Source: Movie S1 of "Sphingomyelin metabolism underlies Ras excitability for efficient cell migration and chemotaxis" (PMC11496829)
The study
The authors use drugs that interfere with sphingomyelin metabolism in starved Dictyostelium discoideum cells, and examine Ras signalling at the cell membrane, cell motility and chemotaxis. Fendiline inhibits acid sphingomyelinase, the enzyme that degrades sphingomyelin to ceramide.

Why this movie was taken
To compare signalling dynamics in control cells (left) and cells cultured with fendiline (right). Upper row: RBD-Raf1-GFP (green), which binds active Ras (Ras-GTP). Lower row: PHD-PKB/Akt-GFP (green), which binds PIP3, together with PTEN-Halo labelled with TMR (a red dye, evidently the magenta channel). Cells are in latrunculin A, which blocks actin polymerization, and 4 mM caffeine, which suppresses the cells' own chemoattractant signalling; no chemoattractant is added. Confocal microscopy, 61 frames, 5 s apart; the printed clock (min:sec) runs from 00:00 to 05:00. Scale bar 3 µm.

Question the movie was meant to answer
Where in the cell are the Ras-GTP, PIP3 and PTEN reporters over time, and does this differ between control and fendiline-treated cells?

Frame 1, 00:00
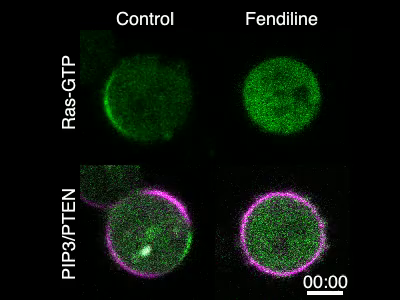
The starved Dictyostelium cells carry an excitable signalling network on the plasma membrane. From other work, Ras activation promotes PI3K production of PIP3, while PTEN converts PIP3 back to PIP2 and stays on membrane where PIP3 is low. Mutual exclusion and positive feedback let the membrane split spontaneously into a front-like Ras-GTP/PIP3 domain and a back-like PTEN domain, which can travel as waves. Latrunculin removes the actin cytoskeleton, so the cells are round and cannot make pseudopods, and with caffeine and no attractant, any pattern should come from the network itself. The experiment asks whether this self-organisation survives when fendiline disturbs sphingomyelin turnover.

The control cells are already polarised. In one, RBD-Raf1 gathers in a single crescent, marking local Ras activation. In the other, PHD occupies an arc where PTEN is missing, and PTEN is densest on the membrane just beside it; the bright internal spot carrying both signals is possibly a vesicle or aggregate. The fendiline cells show no such domain: RBD-Raf1 and PHD remain in the cytosol, and PTEN lines nearly the whole circumference, a uniform back-like state. One frame cannot tell lasting quiescence from a pause between waves.

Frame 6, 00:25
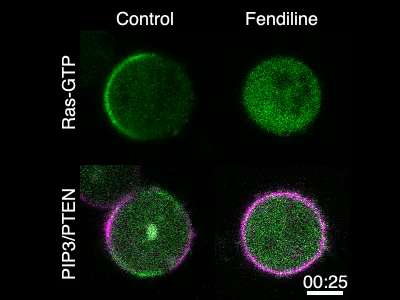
The control membrane is excitable and travelling waves run on it with no cue and no actin. The PIP3 domain moves about a quarter of the way around the cell in 20 s, invading the dense PTEN patch noted earlier, while PTEN re-forms behind it. PIP3 probably displaces PTEN at the leading edge, and recovering PTEN degrades PIP3 at the rear.

By 00:25 that domain has nearly collapsed, with PTEN still sparse there, and PHD marks a new arc on the opposite side. PTEN had already thinned at this site, so local PTEN loss probably lets PIP3 build up, although a wave entering from outside the optical section would look similar.

In the other control cell, the Ras-GTP crescent spreads to about half the circumference, an active front growing into resting membrane.

The fendiline cells stay quiescent: RBD-Raf1 and PHD remain cytosolic and PTEN stays all round, while the control completes most of an excursion.

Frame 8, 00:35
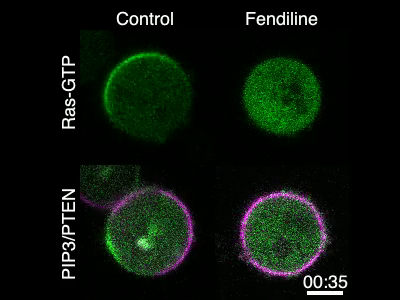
The control membranes keep cycling between front-like and back-like states. In the PHD/PTEN cell, the region that held the first PIP3 domain has returned to the back state: PTEN, sparse there at 00:25, now lines that whole side, so recovery takes about 10 s. PHD meanwhile shifts from its newer arc toward the dense PTEN patch near the neighbouring cell, and most of that PTEN is lost as PIP3 builds up. This front runs round the cell in the opposite sense to the first one, so the membrane has no fixed direction of travel; recovering membrane probably sets it each time. The shift is not smooth: at 00:30 PHD is weak and broken, with PTEN lying between two faint PHD patches. The front may therefore have fragmented and re-formed ahead.

The Ras-GTP crescent now travels, gaining membrane at one end while RBD-Raf1 leaves the other. Renewed activation ahead and inactivation behind, probably by Ras GAPs, would produce this without actin.

The fendiline cells remain quiescent, with cytosolic RBD-Raf1 and PHD and continuous PTEN, though 35 s is still too short to exclude rare firing.

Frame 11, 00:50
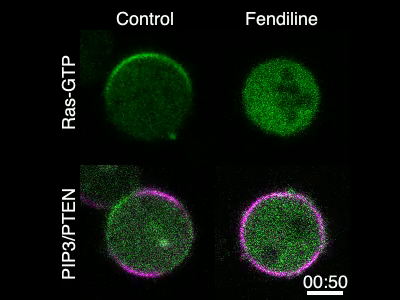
The control membrane now carries its front as a continuous travelling wave. The PIP3 domain keeps its form while PHD advances about a fifth of the circumference in 15 s, reaching the contact with the neighbouring cell. PTEN still lined that contact at 00:35 but is lost as PHD arrives, and it re-forms behind, around the base of the old arc. Part of the contact signal may belong to the neighbour.

On the opposite side, PTEN thins low on the flank at 00:45, then drops along most of it by 00:50 while PHD there is only faint. PTEN loss therefore runs ahead of strong PIP3 build-up, and probably marks a second front starting. PIP3 itself weakens PTEN's hold on the membrane (PMC6203803), so a PIP3 rise too small for PHD to show could still be the trigger. PTEN now remains in two separate caps.

The Ras-GTP crescent also keeps moving in one direction, with RBD-Raf1 spreading ahead and leaving the trailing membrane, so inactivation probably leaves a refractory zone that blocks reversal.

The fendiline cells still show no wave: RBD-Raf1 and PHD are cytosolic and PTEN encircles the membrane.

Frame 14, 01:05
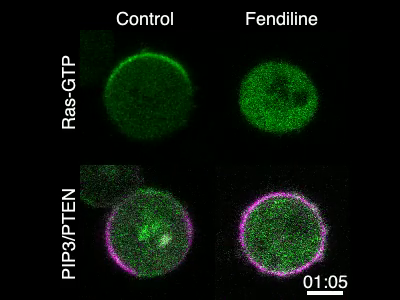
The PIP3 and PTEN domains keep circulating in the same direction around the control cell. The front at the cell contact invades the adjacent PTEN cap, whose near side is lost by 01:00 and carries weak PHD by 01:05, while PTEN re-forms behind it. The suspected second front is now supported: PHD appears faintly where PTEN had dropped, then PTEN disappears from the next stretch of membrane. Both PTEN caps have thus shifted about a sixth of a turn, probably steered by refractory membrane behind each front. The neighbouring cell also exchanges PTEN for PHD at its visible edge, so switching is not peculiar to one cell.

PHD-rich patches without much PTEN grow inside the cell, possibly on internal membranes, or on surface folds entering the optical section.

The Ras-GTP crescent barely moves, so a front can also nearly stall and persist.

The fendiline cells remain quiescent: RBD-Raf1 and PHD stay cytosolic, and PTEN still surrounds the cell.

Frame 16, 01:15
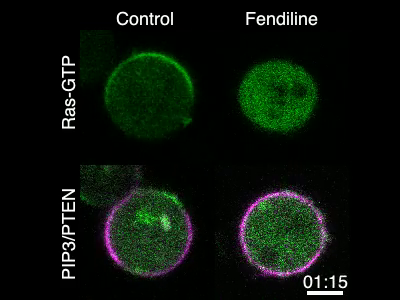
The control cell's PIP3 fronts keep circulating in the same direction, but their rears now move faster than their leading edges, so the fronts narrow. PTEN refills the cell contact and extends from the far side around to the cell's base, while the cap ahead of the main front loses only a short stretch. PHD there condenses from a weak, broad arc into a short, strong one, so PIP3 can intensify even as its domain shrinks. The second front also advances into the other PTEN cap, but with only faint PHD; PTEN loss evidently does not guarantee strong PIP3 build-up.

The Ras-GTP crescent's stall was temporary. At 01:10 RBD-Raf1 spreads at both ends, so active Ras briefly covers more than half the circumference; by 01:15 the leading end has kept its gain while the trailing part weakens and partly separates. Activation can therefore reach back onto membrane it had just left, so the refractory zone behind the crescent is probably not absolute.

The fendiline cells show no front: RBD-Raf1 stays cytosolic, and a brief PHD spot just inside the membrane leaves PTEN in place.

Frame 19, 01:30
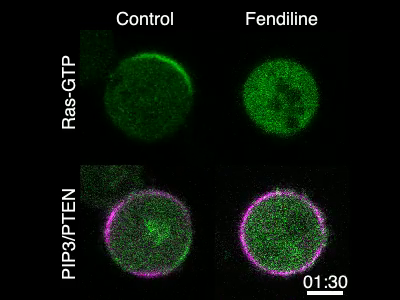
The control membrane sustains two PIP3 fronts that chase each other in the same direction around the cell, each invading the PTEN cap ahead. The main front covers about a quarter turn in 15 s, faster than before; PTEN leaves the far side as PHD arrives and begins returning where PHD was at 01:15, still weakly, as expected of gradual recovery.

The second front strengthens as it moves. PHD brightens near the cell base by 01:20, moves into the other PTEN cap, then fades by 01:30, leaving membrane poor in both markers. PIP3 can thus decline before PTEN visibly returns; falling PI3K activity, or other phosphatases, may contribute. From other work in this system, PTEN also rises only after PIP3 has fallen and PIP2 has risen (PMC6432713).

The Ras-GTP crescent shortens to roughly two-thirds of its length: RBD-Raf1 leaves its trailing membrane while the leading end holds, so inactivation outpaces spread.

The fendiline cells stay quiescent, and the PHD spot has gone without displacing PTEN.

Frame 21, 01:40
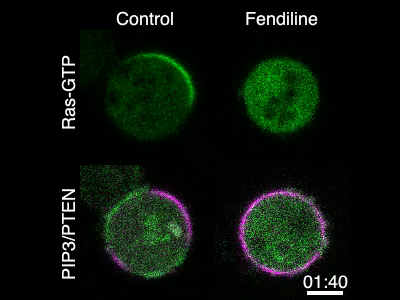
The second PIP3 front had faded but not failed: it re-fires through the PTEN cap ahead of it. PTEN leaves most of that cap, including the cell contact, within 5 s, while PHD has built up only on the near part and is still absent at the contact; by 01:40 PHD fills the vacated membrane as one long arc. PTEN loss thus runs ahead of strong PIP3 build-up, perhaps because local PI3K activity raises PIP3 fully only once its breakdown has fallen, though part of the contact signal may be the neighbour's.

The main front moves from the lower flank to the cell base, pushing out the PTEN there. PTEN shifts ahead onto the stretch that lacked both markers at 01:30, so its return trailed the PIP3 decline by 5–10 s. PTEN also thickens into a dense cap on the far side, completing the slow recovery behind the main front.

The Ras-GTP crescent advances again at its leading end, while RBD-Raf1 dims at the trailing end.

The fendiline cells remain quiescent: RBD-Raf1 and PHD are cytosolic, and PTEN surrounds the cell.

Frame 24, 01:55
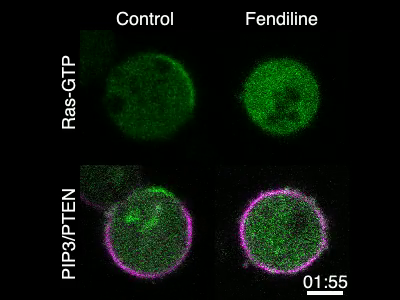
The control cell drops from two circulating PIP3 fronts to one. The main front dies at the cell base: PHD is lost there by 01:45, leaving membrane poor in both markers, and PTEN fills in weakly by 01:50 and continuously by 01:55. It never crossed the stretch ahead, which the second front had only recently vacated, so it probably ran into refractory membrane.

The second front survives and moves on. PTEN retreats steadily before it, while PHD shrinks from a long, faint arc to a short, intense one beyond the contact; membrane at the contact loses PHD before PTEN returns, repeating the earlier lag. PTEN appears on the neighbour's edge too. The internal PHD patches brighten again, their identity still unclear.

The Ras-GTP crescent now weakens along its whole length, as RBD-Raf1 leaves the trailing membrane and the leading end barely advances, so inactivation is outpacing renewed activation.

The fendiline cells remain quiescent, although vacuole-like spaces shift inside the RBD-Raf1 cell, so its interior is still mobile.

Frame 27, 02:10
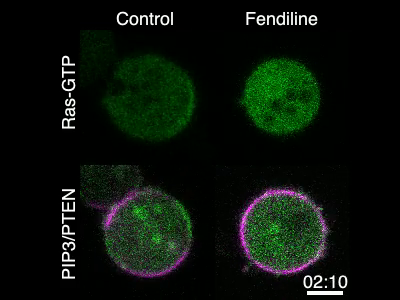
The control membrane re-fires and returns to two circulating PIP3 fronts. The surviving front moves about a sixth of a turn in 15 s, with PTEN retreating ahead of PHD, while PTEN re-forms across the cell contact behind it and a stretch poor in both markers again separates the two. On the flank between contact and base, PTEN thins by 02:05 as faint PHD appears; by 02:10 PTEN has left more membrane toward the contact, so this new front runs in the same direction. It arises just ahead of where the earlier main front died, on the stretch that front failed to cross, and after PTEN had returned there; this supports a refractory block that has now lifted. It could also have entered from outside the optical section.

The Ras-GTP crescent leaves its older membrane and shifts onward, but RBD-Raf1 is down to about half its earlier contrast over a short arc. Activation is now weak but still moving, so the front has not yet gone out.

The fendiline cells remain quiescent: the PHD cell shows only a weak internal patch, with PTEN still all round.

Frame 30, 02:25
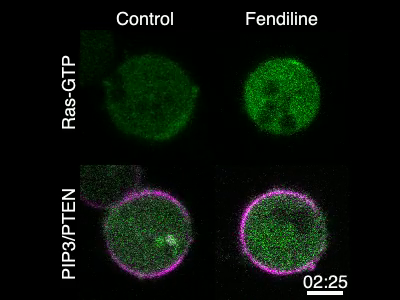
The control membrane's PIP3 fronts are failing while PTEN recovers around them. The older front advances only slightly before PHD fades to near-cytosolic level. PTEN fills in behind it, from the contact over the cell's far side, leaving a narrow gap poor in both markers. The younger front still clears PTEN up to the contact, but PHD stays faint and PTEN returns on the flank behind, so PTEN withdrawal can travel with little PIP3 build-up, perhaps because PI3K activity is low. A bright PHD spot just inside the base appears and vanishes without displacing PTEN.

The Ras-GTP front flickers but persists: RBD-Raf1 falls close to cytosolic level at 02:15, then leaves the flank and strengthens modestly toward the base, so weak activation has moved onward.

The fendiline cells give their first hint of local activity: RBD-Raf1 brightens along a short membrane stretch, and in the other cell PTEN, thinning on one flank since about 02:15, drops sharply at 02:25 with little PHD. Both could be brief fluctuations or section effects, so this is not yet a wave.

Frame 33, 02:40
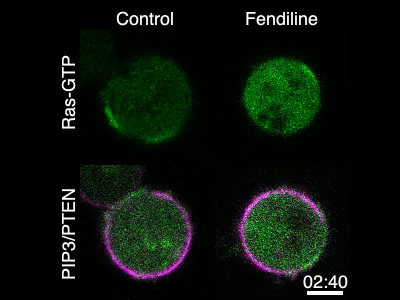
The fendiline cells can still excite, weakly and late. The thinned PTEN on one flank, which I left open as a fluctuation, has lasted 15 s and spreads toward the cell base as PTEN refills its upper end; by 02:40 PHD lines part of the gap. This makes a section artefact less likely and shows a weak front-like domain. In the other cell, the RBD-Raf1 stretch fades by 02:30, then a modest arc appears nearby at 02:40. Fendiline may therefore raise the firing threshold rather than destroy the network.

The control membrane drops to one PIP3 front as PTEN closes the gap left by the older one. The younger front clears PTEN across the cell contact and just beyond, with PTEN recovering behind; PHD stays faint, concentrating slightly at the leading end by 02:40.

Ras re-fires: RBD-Raf1 is nearly cytosolic at 02:30, strengthens at the base by 02:35, then forms a bright separate crescent on the opposite flank within 5 s, either a new activation site or a wave entering the section.

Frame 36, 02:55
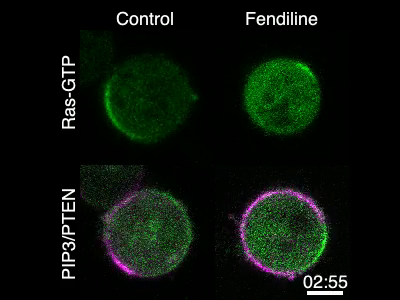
The fendiline cells now make genuine front-like domains. PHD builds up within the gap in PTEN, first near the base, then most strongly on the flank at 02:55. The gap's borders barely move, so PIP3 is rising and shifting inside a pinned domain while PTEN holds most of the circumference. In the other cell, RBD-Raf1 condenses into a short, bright arc, about a tenth of the circumference, that shifts little. The drug evidently leaves excitation possible, but probably hinders its onset and spread, though these are single cells.

The control front instead expands quickly. PTEN withdraws beyond the contact and, separately, from the lower flank by 02:45, isolating a PTEN island that disappears by 02:55. PHD brightens behind the first withdrawal at 02:50, then spreads as a long, weaker arc; only a short dense PTEN cap remains, while PTEN returns weakly at the contact.

The new Ras-GTP crescent grows from both ends to about a third of the circumference, which favours local ignition spreading into resting membrane, while the older base patch fades first.

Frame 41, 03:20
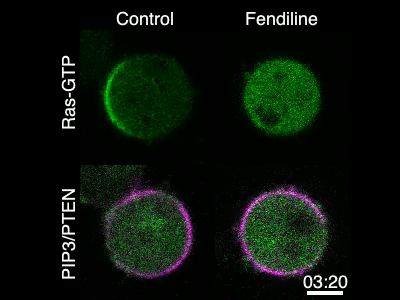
The fendiline cells' fronts now go out after only slow, local movement, while the control membranes keep cycling. RBD-Raf1 is back near cytosolic level by 03:05–03:10 in one cell. In the other, PHD stays intense until 03:10, retreats from its base end so that its centre drifts about a tenth of a turn in the 30 s since 02:40, is faint at 03:15 and gone by 03:20, leaving flank membrane still poor in PTEN. PIP3 decline thus precedes PTEN return here too, so the drug spares switching off, while spread probably remains impaired.

The control's last dense PTEN cap is invaded by 03:00, leaving PTEN mainly at the contact. From there and from the lower far flank, PTEN refills the far side by 03:10. PHD condenses at the base, moves into the former cap, then fades. PTEN withdrawal continues into the contact, although PHD stays faint. By 03:20 PTEN also thins above the far flank, possibly starting another front.

The control Ras-GTP crescent is strongest at 03:05 and lengthens slowly toward the upper flank while still holding most of its older membrane, so sustained activation and slow travel coexist.

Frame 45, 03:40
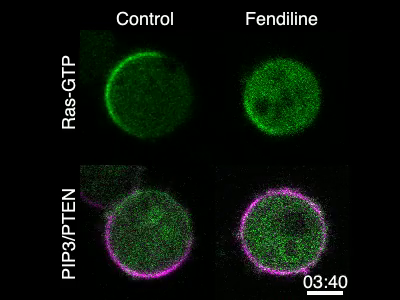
The control membrane reorganises into one broad front-like half and one back-like half. The PTEN thinning above the far flank was indeed a new front: PTEN withdraws from there in both directions, leaving the cap near the cell contact by 03:30 and retreating down the flank through 03:40. PTEN meanwhile refills the side below the contact and joins the base, so the back domain is displaced around the cell. PHD builds up only as a faint arc across the vacated membrane, so extensive PTEN loss again brings little PIP3.

The control Ras-GTP crescent gains about a sixth of the circumference at its leading end while the base end dims more slowly, so activation outpaces inactivation and the front lengthens.

In the fendiline cell, PTEN returns slowly to the spent flank: about half is regained by 03:35, some 20 s after PHD faded, roughly twice the usual control lag, and the flank is still thin at 03:40. The domain is recovering in place. In the other fendiline cell, RBD-Raf1 fires again on different membrane: a short arc appears at the lower flank by 03:30 and spreads to about a fifth of the circumference by 03:40, so this membrane can still extend an active patch over a short distance.

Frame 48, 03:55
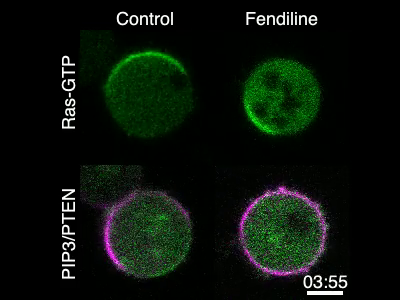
The control PIP3 front becomes a one-way travelling wave again. PTEN retreats down the far flank and leaves the cell base, more than a quarter turn in 15 s, until it remains densest only on the side below the neighbouring cell. PHD follows: it brightens on the far flank at 03:45, then shifts toward the base. Meanwhile PTEN refills the contact and, more weakly, the upper far side. The edge that had spread toward the contact has thus reversed, probably because PI3K activity declined there, leaving only the front running into recovered membrane.

The control Ras-GTP crescent changes from lengthening to moving: RBD-Raf1 advances at one end while the older flank empties, so inactivation has caught up.

The fendiline cell's second Ras firing is now confirmed. RBD-Raf1 builds into a bright arc by 03:50 and intensifies without widening, so local amplification works while spread probably remains restrained. In the other fendiline cell, PTEN stays all round, with no PHD domain.

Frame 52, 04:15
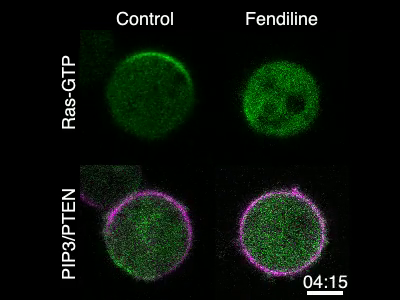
The control PIP3 front keeps travelling the same way, but in a stop-and-go fashion. From 03:55 to 04:05 its leading edge barely moves while PTEN refills the far side behind it, so PHD condenses into a short arc at the cell base. The front then breaks into the dense PTEN cap: by 04:15 PTEN has left the whole side below the neighbouring cell, and PHD follows onto only its lower part. PTEN withdrawal again runs ahead of PIP3 build-up, and probably accelerates once local activity crosses threshold.

The control Ras-GTP crescent shortens as it moves, because RBD-Raf1 leaves the trailing flank faster than it spreads at the leading end.

The fendiline cell's second Ras firing dies out near where it began. RBD-Raf1 holds its arc until 04:05, then fades from the base end, leaving only a faint flank remnant by 04:15, about 45 s after the arc appeared. Inactivation thus works, and failed spread remains the likelier defect. The other fendiline cell stays quiescent, with PTEN all round.

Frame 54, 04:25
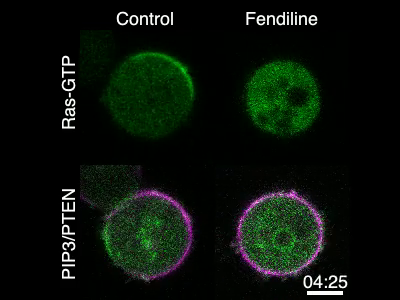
The control PIP3 front rolls on from the cell base to the neighbour contact as PTEN rebuilds behind it. PHD fills the side below the neighbour by 04:20, which PTEN had already vacated by 04:15, then leaves the lower flank. PTEN withdraws across the contact by 04:25 while PHD is still weak there, and thickens along the far lower side toward the base, leaving a gap poor in both markers behind the PHD. PIP3 production therefore probably lags PTEN loss, just as PTEN return lags PIP3 decline.

The control Ras-GTP crescent moves without shortening further: RBD-Raf1 extends down the leading flank as the trailing end dims, so activation and inactivation are now nearly balanced.

In the fendiline cells, the last Ras-GTP remnant disappears by 04:25 without having seeded a wave. The other keeps PTEN all round; PHD faintly outlines a round internal compartment, possibly a vacuole, with no sign of surface PIP3 signalling.

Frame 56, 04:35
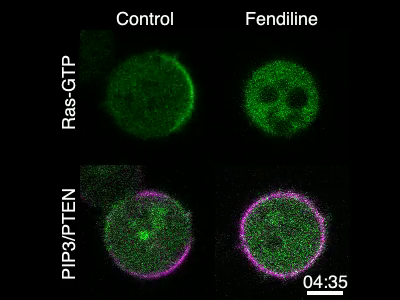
The control membrane opens a second front inside its PTEN domain while the older one fails. By 04:30 PTEN is lost from a short stretch of the upper far side, with PTEN still dense on both sides, so this front did not spread along the visible edge from the older one. It probably ignited locally, or entered from outside the optical section. By 04:35 the gap has widened mainly down the far flank, splitting PTEN into a cap near the contact and a lower domain; PHD there is only faint, so PTEN loss again leads. The older front stalls at the contact: its PHD fades, and PTEN returns weakly on the lower flank behind it.

The control Ras-GTP crescent advances about a sixth of a turn at nearly constant length, a travelling wave with activation and inactivation balanced.

The fendiline cells remain quiescent, with RBD-Raf1 cytosolic and PTEN all round; a brief PHD spot beneath the membrane at 04:30 displaces no PTEN.

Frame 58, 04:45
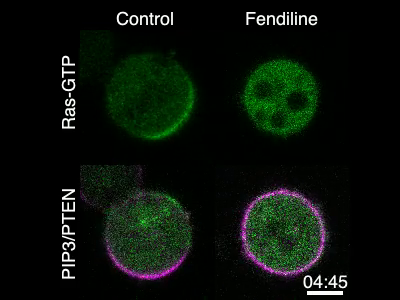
The control membrane again sorts into one front-like and one back-like half. The PTEN cap between the two fronts disappears within 5 s, by 04:40, so their PTEN-poor zones join across the top of the cell. The older front dies there: PHD fades below the contact, and by 04:45 PTEN has refilled the lower part of that side, while the contact itself stays poor in both markers. The newer front survives and pushes slowly down the far flank as PTEN retreats before it. PHD condenses into a moderate arc on the upper far side only by 04:45, 10–15 s after PTEN first left, so PIP3 build-up lags once more.

The control Ras-GTP crescent travels about another sixth of a turn onto the base. RBD-Raf1 is now strongest toward the leading end and tapers behind, as expected if inactivation follows the front.

The fendiline cells remain quiescent, with cytosolic RBD-Raf1 and PTEN all round; another transient PHD spot beneath the membrane displaces no PTEN, possibly a moving internal compartment.

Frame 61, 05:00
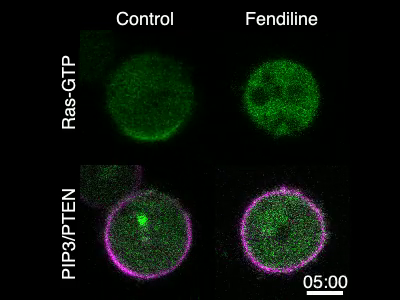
The control membrane ends the movie returning to a nearly complete back-like state: the surviving front also fails. PHD fades steadily on the upper far side, still weakly visible at 04:50 and lost by 04:55–05:00, while PTEN refills the far flank and the neighbour contact mainly from 04:55 to 05:00, so PTEN return again trails PIP3 decline. Only the top stays poor in both markers. PTEN thins at the base and lower far flank as it spreads, perhaps because a limited pool is shared over more membrane, or because another withdrawal is beginning. The bright internal PHD spot leaves surface PTEN undisturbed.

The control Ras-GTP crescent shortens and weakens, since RBD-Raf1 empties the flank faster than it advances along the base.

The fendiline cells stay quiescent. Over five minutes they produced only brief Ras-GTP or PIP3 domains that shifted little, whereas control fronts kept re-forming and travelling. Disturbed sphingomyelin turnover probably hinders Ras firing and perhaps spread; in mammalian cells fendiline depletes phosphatidylserine and K-Ras from the plasma membrane (PMC8244928), but Ras placement is not reported here, and these are single cells.

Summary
The Dictyostelium membrane switches between a front-like state, with Ras-GTP and PIP3, and a back-like state that holds PTEN. From other work, Ras is the excitable element and drives, through PI3K, a PIP3/PTEN pair kept apart by mutual inhibition (PMC6432713, PMC6203803); here patterns form without F-actin or added attractant. In control, a Ras-GTP crescent persisted almost throughout, widening over resting membrane (00:25), travelling, nearly dying (02:00–02:30), re-firing by 02:40 and reaching the base by 05:00. In the other control cell, PIP3 fronts invaded PTEN caps: the first ran one way round (00:00–00:25), later ones mostly the other; two circulated at 01:15–01:40, one died at 01:45, and others ignited and failed until PTEN covered most of the membrane at 05:00. Refractory membrane behind each front probably steered them. The fendiline cells were mostly quiescent, with RBD-Raf1 and PHD cytosolic and PTEN all round. They fired late and locally: a PIP3 domain in a PTEN gap (about 02:25–03:15), and RBD-Raf1 arcs around 02:40–03:05 and 03:30–04:15. These switched off near where they began.

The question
In control, Ras-GTP and PIP3 reporters form moving membrane domains, and PTEN occupies mainly the membrane without PIP3 (00:00, 01:15, 03:55), although some stretches lack both. With fendiline, RBD-Raf1 and PHD stay mostly cytosolic and PTEN nearly uniform (00:00, 01:15, 05:00), interrupted by brief domains that shift little (PTEN gap at 02:25, PHD in it at 02:55, RBD-Raf1 arc at 03:55). The movie clearly shows a difference between these cells, but answers only partly for the treatment. Each condition has one main cell per reporter set, Ras-GTP and PIP3/PTEN are in different cells, the fendiline RBD cell has brighter cytosol, which could mask weak arcs, and one optical section can hide fronts elsewhere. Movie S3 of the same paper supports a drug effect: three of four measurable fendiline cells showed almost no RBD-Raf1 arcs, while the cells measured after sphingomyelinase, washout or both showed them most of the time. That rescue points to sphingomyelin, which this movie alone cannot.

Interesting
1. PTEN loss starts before PHD has built up: averaged over the control membrane outside the contact, PHD peaks about 5 s after PTEN is lost, and PTEN is half restored about 10 s after PHD falls, leaving membrane poor in both (01:30, 04:30–04:45). PTEN release may permit the full PIP3 rise, or a small PIP3 rise that PHD misses may expel PTEN. The return lag agrees with earlier work (PMC6432713). Moderately sure of the order, not of its cause. Test: faster imaging of RBD, PHD and PTEN in one cell, and in PI3K-inhibited cells.

2. Fendiline domains ignite and intensify but move little: the PIP3 domain drifted about a tenth of a turn in 30 s, against up to a quarter turn in 15–20 s in control. This suggests impaired propagation as well as rarer firing, but rests on about three events, and one fendiline cell in Movie S3 fired repeatedly with moving arcs, so spread is not always lost. Test: membrane kymographs of many cells, with local optogenetic Ras activation and graded sphingomyelinase.

3. Vacuole-like spaces grow in the fendiline RBD-Raf1 cell, from about 5% of the interior at the start to about 14% at the end (02:25, 03:55, 05:00). Fendiline is a cationic amphiphilic drug, so acidic compartments may swell, an effect separate from Ras signalling. Low confidence: the control RBD-Raf1 cell also shows smaller, transient spaces (01:50, 03:55), one fendiline PHD-cell compartment comes and goes, and compartments drift through the section. Test: z-stacks with endolysosomal and contractile-vacuole markers, comparing an unrelated amphiphilic drug and sphingomyelinase mutants.

